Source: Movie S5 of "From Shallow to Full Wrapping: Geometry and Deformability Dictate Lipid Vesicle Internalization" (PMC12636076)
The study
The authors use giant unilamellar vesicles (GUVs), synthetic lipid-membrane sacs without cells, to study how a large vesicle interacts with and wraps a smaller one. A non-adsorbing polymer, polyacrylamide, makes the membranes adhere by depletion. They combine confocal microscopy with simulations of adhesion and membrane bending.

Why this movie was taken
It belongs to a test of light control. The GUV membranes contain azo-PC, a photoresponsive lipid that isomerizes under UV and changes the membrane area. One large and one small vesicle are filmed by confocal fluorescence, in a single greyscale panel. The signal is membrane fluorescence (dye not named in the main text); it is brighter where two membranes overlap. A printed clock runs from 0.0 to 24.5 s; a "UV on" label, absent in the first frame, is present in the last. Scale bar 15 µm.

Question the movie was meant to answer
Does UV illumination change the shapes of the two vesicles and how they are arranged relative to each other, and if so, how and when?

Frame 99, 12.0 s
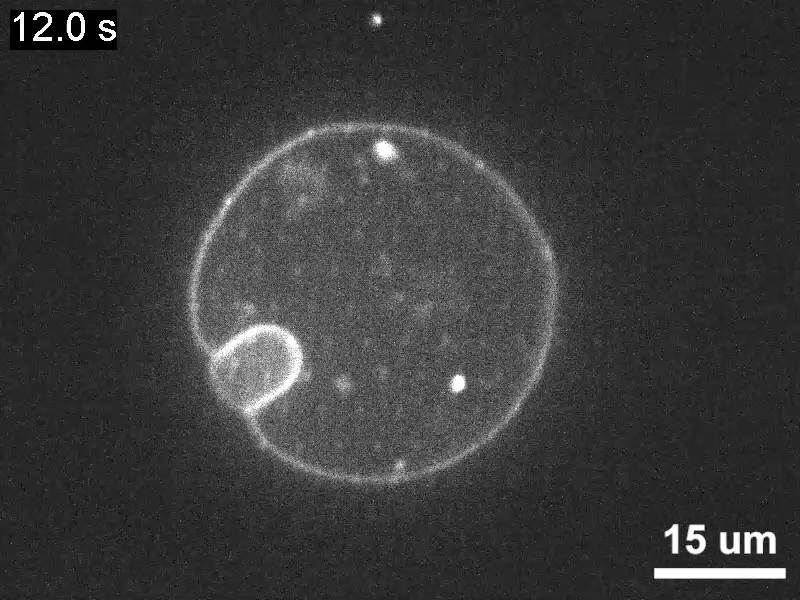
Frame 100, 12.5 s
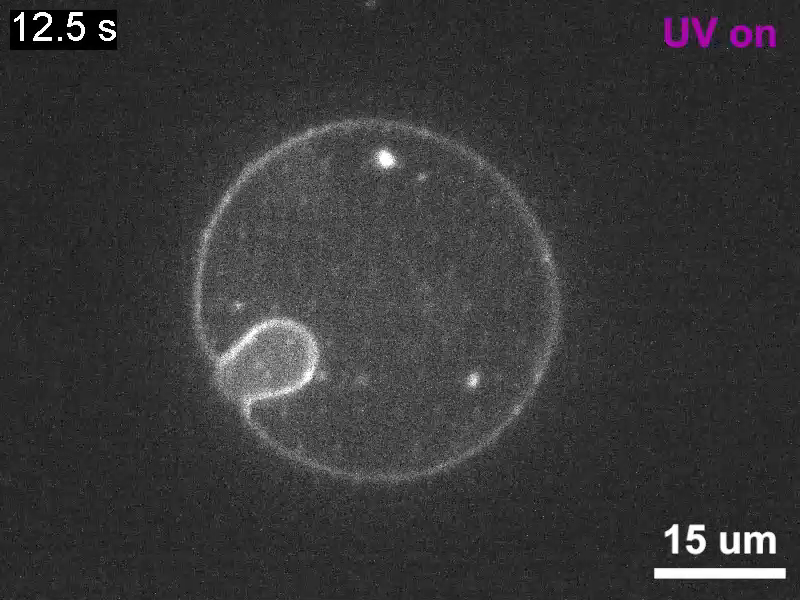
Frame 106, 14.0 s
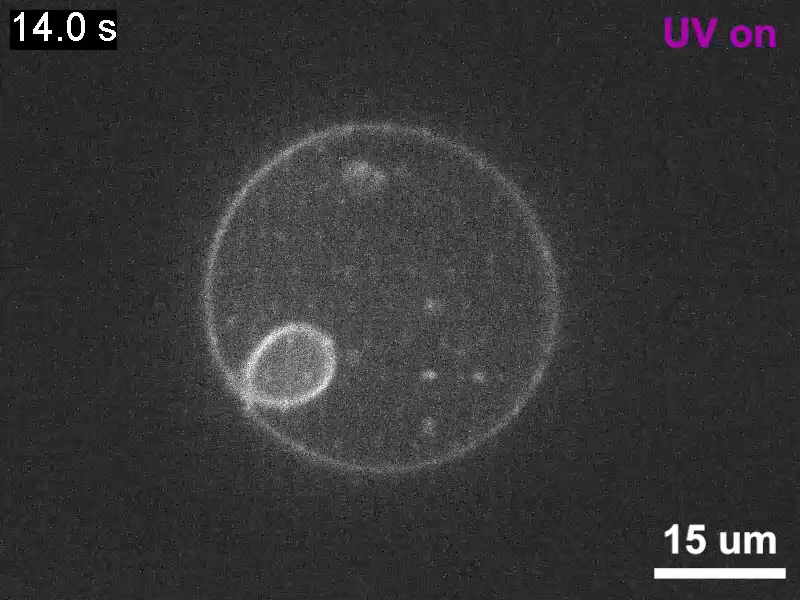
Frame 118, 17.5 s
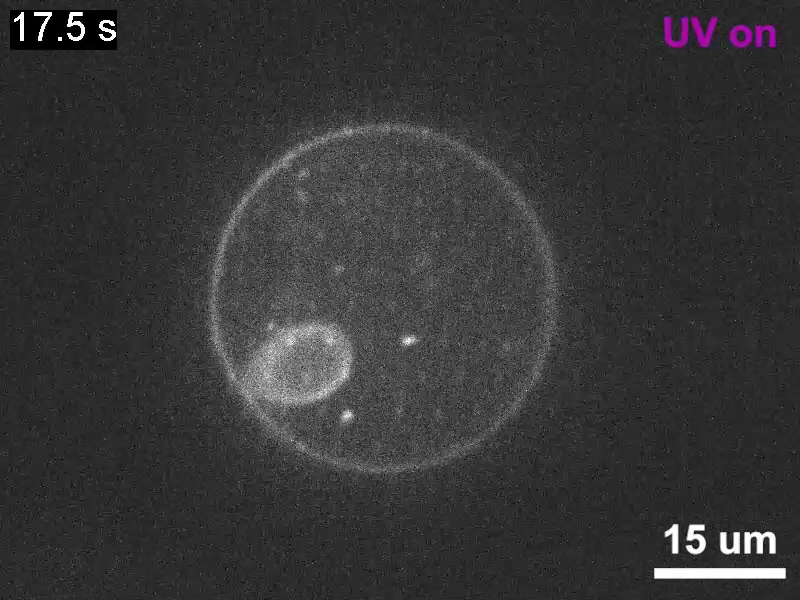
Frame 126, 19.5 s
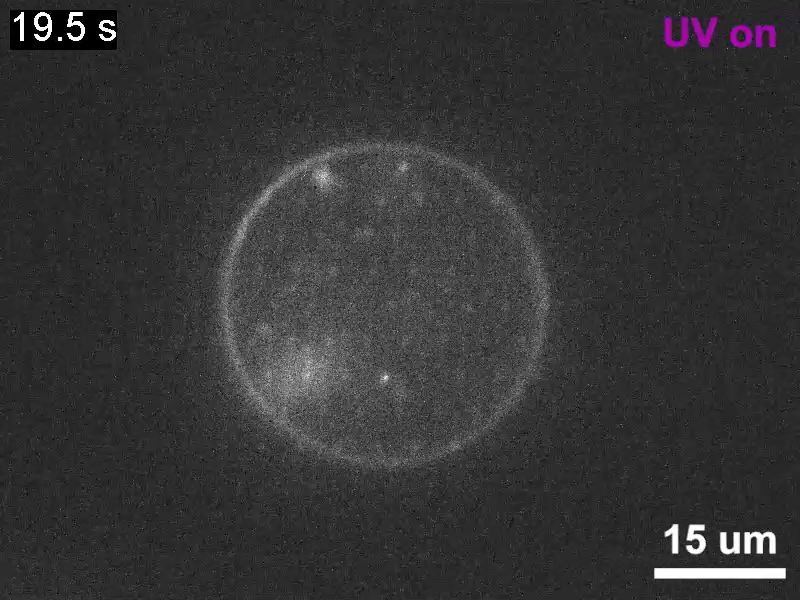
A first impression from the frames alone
The large vesicle shows no visible excess area after UV: it looks rounder and slightly narrower than before. Seen: before UV the outline flattens or becomes slightly angular at times (about 2, 9 and 10.5 s). After UV it is smoothly round, and when the small vesicle is back in focus it is about 4% narrower than before UV. Inference: covering the remaining cap needs only about one percent of the large vesicle's area, so an expansion of many percent should leave it floppy. Either the expansion is small and mostly consumed, or the extra area is stored where this section cannot see it (fine tubes, buds, or elongation along the optical axis), or spontaneous tension returns through a curvature change. Taking in the small vesicle at fixed volumes should not narrow the outer sphere.

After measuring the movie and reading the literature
Host vesicle narrows as it swallows another
After UV light makes a large lipid vesicle finish swallowing a smaller one, its outline in the filmed slice is about 4% narrower; the two movies of full swallowing without UV show hosts narrowing and steadying too, so the missing slack is probably used up by the swallowing, although a shift of focus accounts for an unknown part of the 4%.

The test that would settle this, volume and area from z-stacks, cannot be run on these movies. What follows concerns one vesicle in one changing optical section.

The reader saw the host rounder and about 4% narrower after UV, without the slack that an expanded membrane should give. The narrowing is in the pixels: 20.4 um before, 19.6 um in the last frames. Part of the time course is focus: the radius dips to 155 px when the small vesicle leaves the section and rebounds within two seconds, and ring blur under UV predicts the final radius. That calibration is loose: one of its two measures is not significant in the refocusing frames, and one overlaps early UV frames of larger radius. 'Rounder' is weak, since a calm pre-UV stretch is equally round. Wobble is lower, 0.42% against 0.47-0.78%, though the ranges of individual windows just touch.

The other movies shifted my reading. Both movies of full engulfment without UV show the host narrowing, by 10-13% and 12%, and becoming steadier or rounder as the guest enters (2 of 2). The UV movie without full engulfment shows no narrowing: the host widens about 1.3% at UV onset and relaxes (1 of 1). Narrowing therefore goes with full engulfment rather than with UV. This contradicts the reader's statement that engulfment at fixed volume should not narrow the outer outline, which assumes a sphere. The supplement says large vesicles here are gravity-flattened pancakes with circular cross-section, and Fig. 3A shows hosts of reduced volume below 0.9 that look circular. A pancake that loses slack narrows; a round slice does not show that slack is absent. Cause remains inferred, since focus moves in S2 as well.

Is missing slack surprising? Not with the paper's figures: expansion about 3%, the pair just crossing the full-wrapping line, and a nearly spherical host expected afterwards. The reader's one percent for the cap counts one sheet; the outer shell also loses the guest's exposed face, leaving roughly 0-1% by a hand-read estimate. An oblate estimate gives narrowing or slight widening depending on the wrapped fraction, so it does not prove the size.

Tubes may contribute: the authors suggest them for this pair after UV cycling, but none is resolved here. Spontaneous tension has no evidence. Reduced wobble departs from the supplement's general remark on UV fluctuations.

Verdict: the reader's first option, a small expansion mostly consumed, is the paper's own account. The 4% is a mixture of focus and real shape change in unknown proportion. The nearest other work opened, PMC11187966, uses the same area bookkeeping; only the unplotted host narrowing is left over.

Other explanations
1. Focus alone: a section about 5.7-6.3 um off the equator of an unchanged sphere gives 170 px, and blur predicts the plateau radius. Against: onset at UV, and the no-UV hosts. As main cause 40%; as some contribution 85%. 

2. Area lost to fine tubes or buds. The authors report internal tubes after repeated UV and suggest them for this pair. Blurred internal objects appear near the guest late on, but none is resolved growing from the membrane, and particles were inside before UV. Main 5%, contribution 20%. 

3. Spontaneous tension from a curvature change: no measurement, 3%. 

4. Water loss: a real 4% radius loss in a sphere would be about 11% of volume in seconds; no evidence, 2%. 

5. Fitting noise: excluded for radius (two methods), possible for the static 'rounder' claim.

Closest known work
PMC12636076 (source, opened): same pair; small expansion, nearly spherical end state, pancake hosts and tube loss are all stated. Left over: the in-plane narrowing itself is not measured there. 
PMC11187966 (opened): azo-PC vesicles engulf condensates under UV; area goes to the contact or to nanotubes, and without salt asymmetry UV gives large fluctuations. Same bookkeeping; different cargo, about 18% expansion. 
PMC10625111 (opened): azo-PC vesicles enlarge and bud under UV; oblate vesicles look spherical in projection because of gravity. No engulfed vesicle. 
PMC6096984 (abstract only): light-driven area increase and budding with a soluble azobenzene.

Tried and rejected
My first reading, narrowing mostly focus, was weakened when S2 and S3 were opened. Radius alone as a size measure: rejected, it follows focus. Pre-UV blur as reference for UV frames: brightness changes at UV on. First S4 fit locked onto the guest; discarded for a tracked refit. Circularity as proof of no slack: rejected. Oblate model as quantitative proof: rejected, sign depends on wrapped fraction. Searches on engulfment and gravity flattening found nothing closer. Volume and area cannot be tested without z-stacks.

